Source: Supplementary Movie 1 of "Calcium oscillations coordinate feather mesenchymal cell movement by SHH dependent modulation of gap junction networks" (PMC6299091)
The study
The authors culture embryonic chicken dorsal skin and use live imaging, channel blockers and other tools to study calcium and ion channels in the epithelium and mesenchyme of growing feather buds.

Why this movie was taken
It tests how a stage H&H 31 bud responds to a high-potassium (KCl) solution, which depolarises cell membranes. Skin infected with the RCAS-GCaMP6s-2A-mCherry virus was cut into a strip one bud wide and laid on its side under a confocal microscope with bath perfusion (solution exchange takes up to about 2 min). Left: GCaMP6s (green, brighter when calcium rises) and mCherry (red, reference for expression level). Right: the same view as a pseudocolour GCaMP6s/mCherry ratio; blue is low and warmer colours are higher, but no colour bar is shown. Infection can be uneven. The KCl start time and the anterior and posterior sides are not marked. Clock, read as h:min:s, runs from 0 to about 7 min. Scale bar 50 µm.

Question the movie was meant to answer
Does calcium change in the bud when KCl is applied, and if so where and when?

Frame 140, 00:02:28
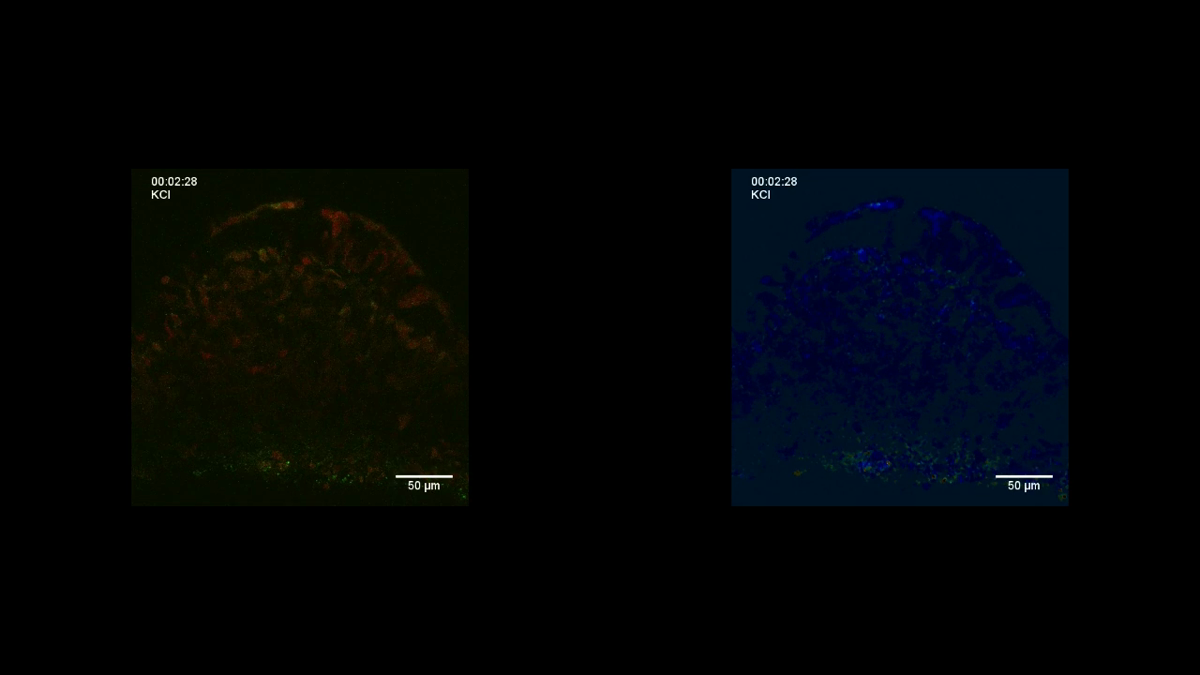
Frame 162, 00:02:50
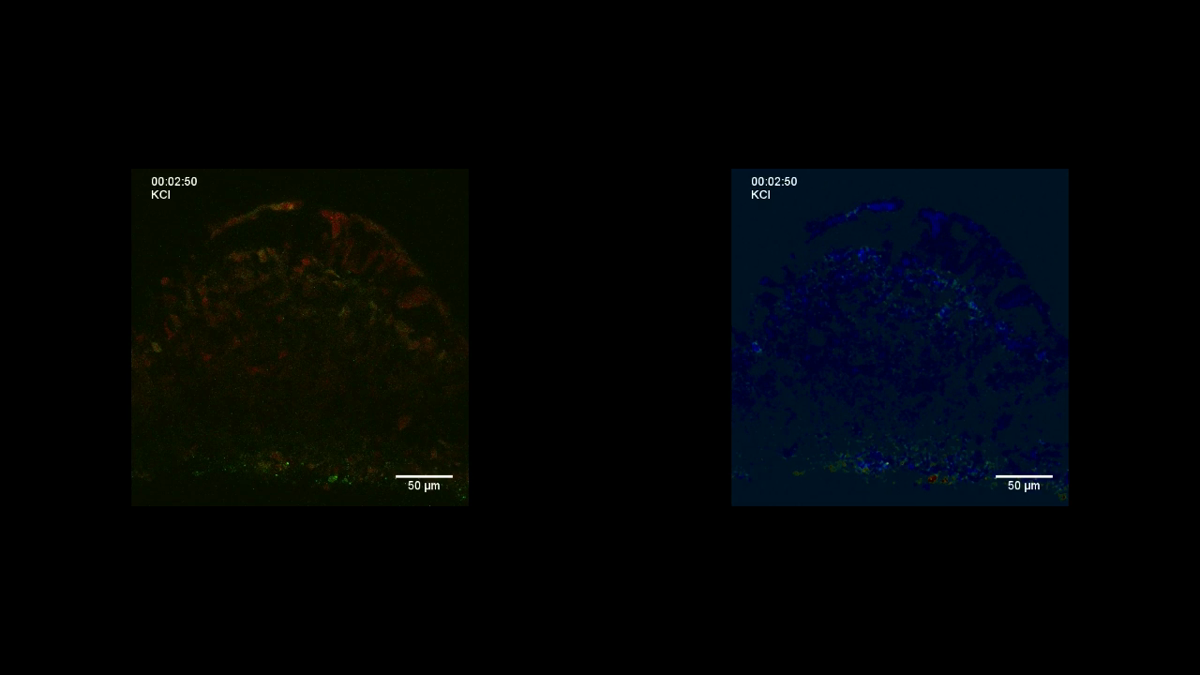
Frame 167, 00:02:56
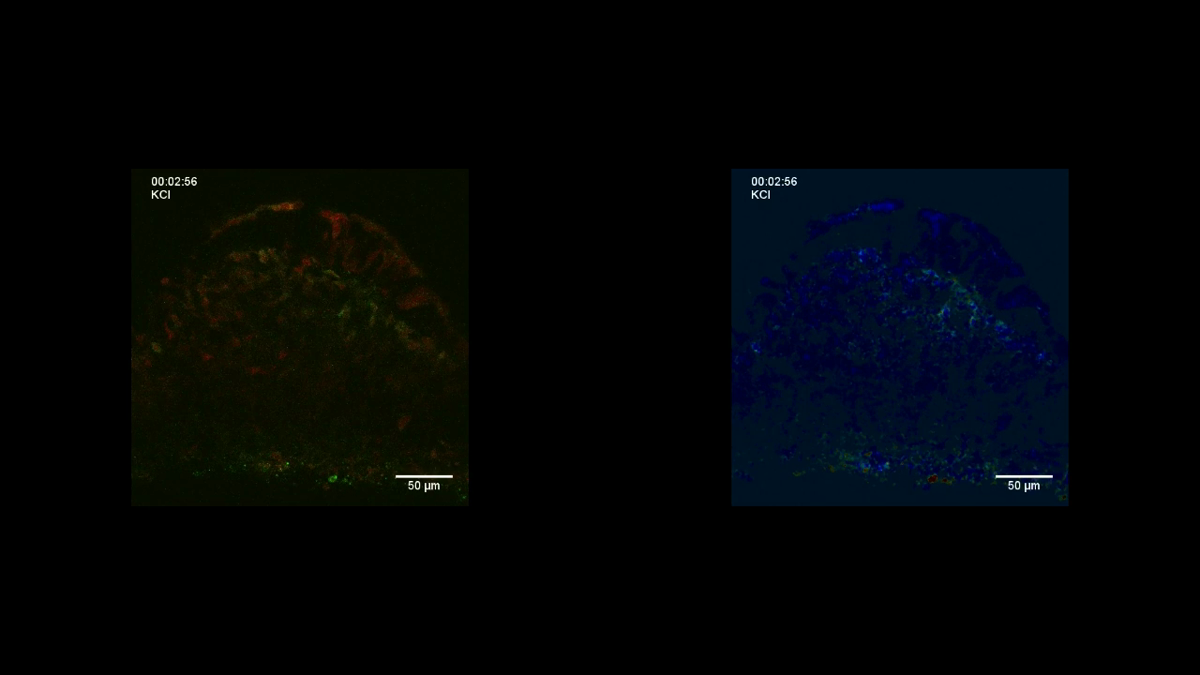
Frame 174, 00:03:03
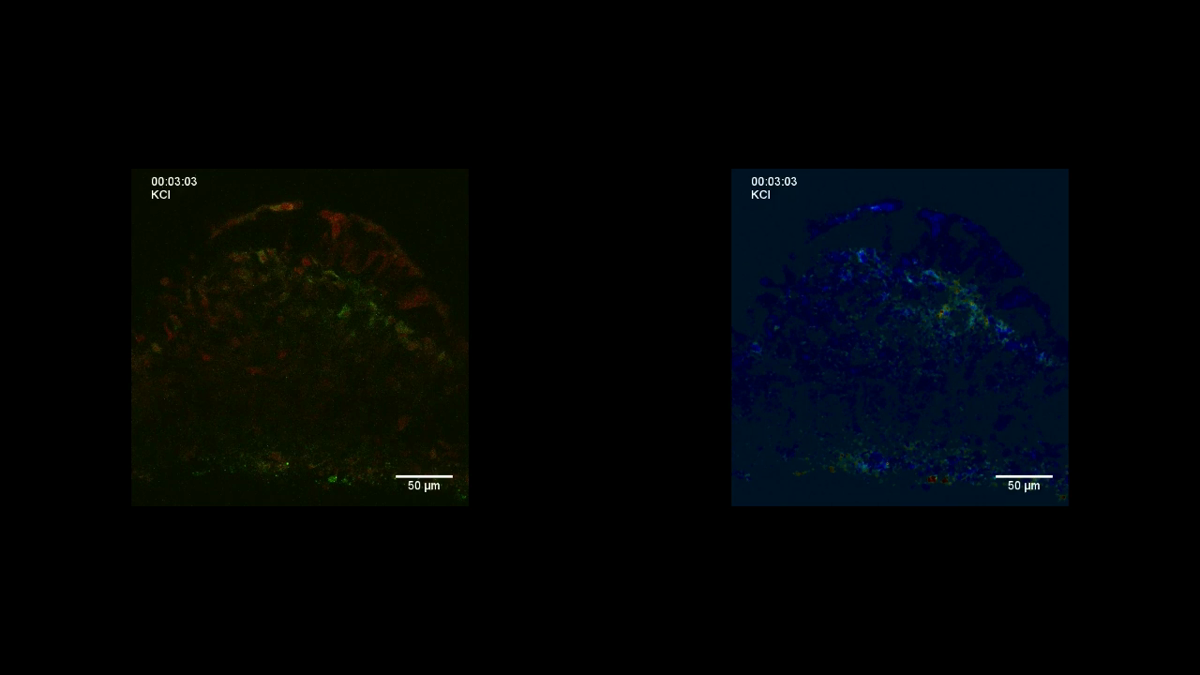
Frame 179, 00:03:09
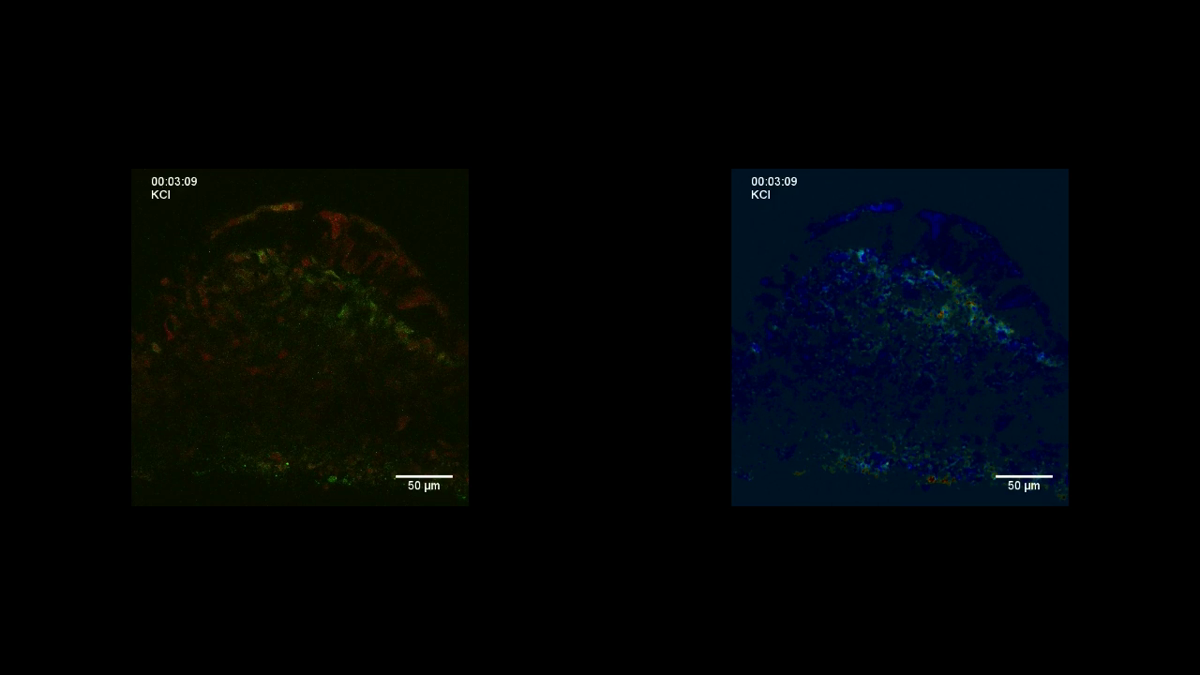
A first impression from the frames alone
The KCl response stops sharply at the epithelial boundary and is strongly one-sided. Seen: shoulder mesenchyme reaches about 2.5 times baseline while labelled epithelium directly above stays low as a layer, although single cells in it flash strongly. The opposite flank rises by only about a fifth. Established: high potassium should depolarise most exposed cells. Inference: competence differs by layer and side, which fits localised voltage-gated entry or coupling better than a general depolarisation response. Uneven bath flow could contribute to side bias.

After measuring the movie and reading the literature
Potassium excites feather mesenchyme, mostly rear, not epithelium
When a young chick feather bud is bathed in high potassium, calcium rises in the inner mesenchyme, mainly on its posterior side, but not in the overlying epithelium as a layer; the movie shows this clearly and the source paper already reports it.

A chick feather bud is a dome of mesenchyme under an epithelial cap. The reader saw that high potassium raised calcium in one shoulder of the mesenchyme and stopped at the epithelium. The pixels bear this out.

Seen. The shoulder mesenchyme rises 2.49-fold, the epithelium above it 1.12-fold and the opposite flank 1.09-fold, with red fluorescence nearly unchanged and equal on the two flanks. Counted by small patches, 44 of 49 shoulder patches respond, 6 of 70 epithelial and 1 of 56 flank patches. The drop happens within about 5-10 um. Two single epithelial cells flash, one before the mesenchyme responds; two events are too few to link to KCl.

Repeats. In three other KCl movies, 1 of 329 epithelial patches responds, against 566 of 577 in posterior or whole mesenchyme. The positive control settles the reporter question: when calcium is returned after store depletion, 94 of 106 epithelial patches brighten. The side bias is less general. It is near complete in the stage 31 and 34 strips (one each), only a difference of size in two stage 35 strips, where anterior or left mesenchyme also responds (74 of 74 and 134 of 164 patches), and nearly absent in the stage 35 explant.

Untested. No voltage imaging, no reversed flow, no stage 31 blocker movie. The best account is that mesenchyme, posterior first, is competent for voltage-gated entry, helped by gap junctions; that is inferred from the paper's stage 35 blockers. Flow remains a possible contributor, because all four strips are stronger on image right. Against flow, the flank's small rise is not late, and the same shoulder was bright before KCl, with a matching map (r = 0.77, null 0.05). Epithelial CACNA1C transcript leaves open why epithelium is silent.

Already known. The text says "in mesenchymal but not epithelial cells", the movie caption says "in posterior mesenchyme", and Fig. 2b shows this bud. Reviewers raised the same doubts about epithelial reporter function, and the authors discussed anterior expression in another reply. The supplementary figure images could not be opened. What is left is small: counts, fold changes and a boundary width. The finding is real, largely explained and published, so interest is low.

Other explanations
1. Uneven bath delivery. Side bias about 12%, layer under 3%. For: shoulder onset (157 s) precedes core (167 s) and apex (172 s), and in all four strips the stronger side is image right. Against: the flank's small rise peaks at 181 s, before the shoulder at 202 s; the outer epithelium does not respond; the same region was high before KCl. Not excluded without flow reversal.

2. Uneven expression or indicator buffering. Side bias about 12%, layer under 5%. For: authors say mCherry is often higher anteriorly and could dampen the signal; Movie 3 red 43 anterior vs 30 posterior. Against: equal red in this bud, nearly equal in Movie 2 (23.7 vs 21.6) and Movie 14 (15.2 vs 16.3).

3. Epithelium depolarises but lacks functional channels, versus does not depolarise. The movies cannot separate these.

4. Focus, drift or bleaching. Under 3% for the main movie: red nearly flat while green more than doubles. Red falls in Movie 2 posterior mesenchyme (21.6 to 18.2) and Movie 5 epithelium (19.7 to 16.4), so those ratios are less exact.

5. A posterior domain active beforehand and re-triggered by KCl: compatible with the main explanation.

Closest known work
Nearest: PMC6299091 (opened; the source): same finding in the same bud, with nifedipine, gap-junction and CRAC tests. Left as new: only patch counts, fold changes and a boundary width.

PMC11161087 (passages opened): connexins by tissue in feather patterning; cites the source for calcium; no KCl calcium response by layer in the passages read.

PMC8214094 (passages opened): electric pulses reorient buds through the epithelium, calcium channels implicated; no KCl imaging in the passages read.

PMC5919969 (abstract opening only): single-cell calcium transients in mouse epidermis, similar to the rare epithelial flashes; no KCl.

PMC3221679 (abstract opening only): potassium channels and calcium oscillations in chondrogenic cells; no bud layers.

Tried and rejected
Drift, bleaching, background in the main movie: red and background flat, rejected. Uneven labelling: rejected for this bud, kept as possible for Movie 3. Epithelial onset at 123 s from the threshold: produced by one flashing cell. Start/KCl map match as shared-baseline noise: rejected, r stays 0.77 with separate baselines. Epithelial peak ratios of x1.27-1.5 in Movie 5 and x1.36 in Movie 2 anterior epithelium (late, frame 277): picked as smoothed maxima; the fixed-window Movie 5 value is x0.97 with 0 of 192 patches, the Movie 2 anterior epithelium was not patch-tested. Flashes at x=427,y=480, in the bottom cut-edge band near the scale bar, not counted. First script failed on an import.

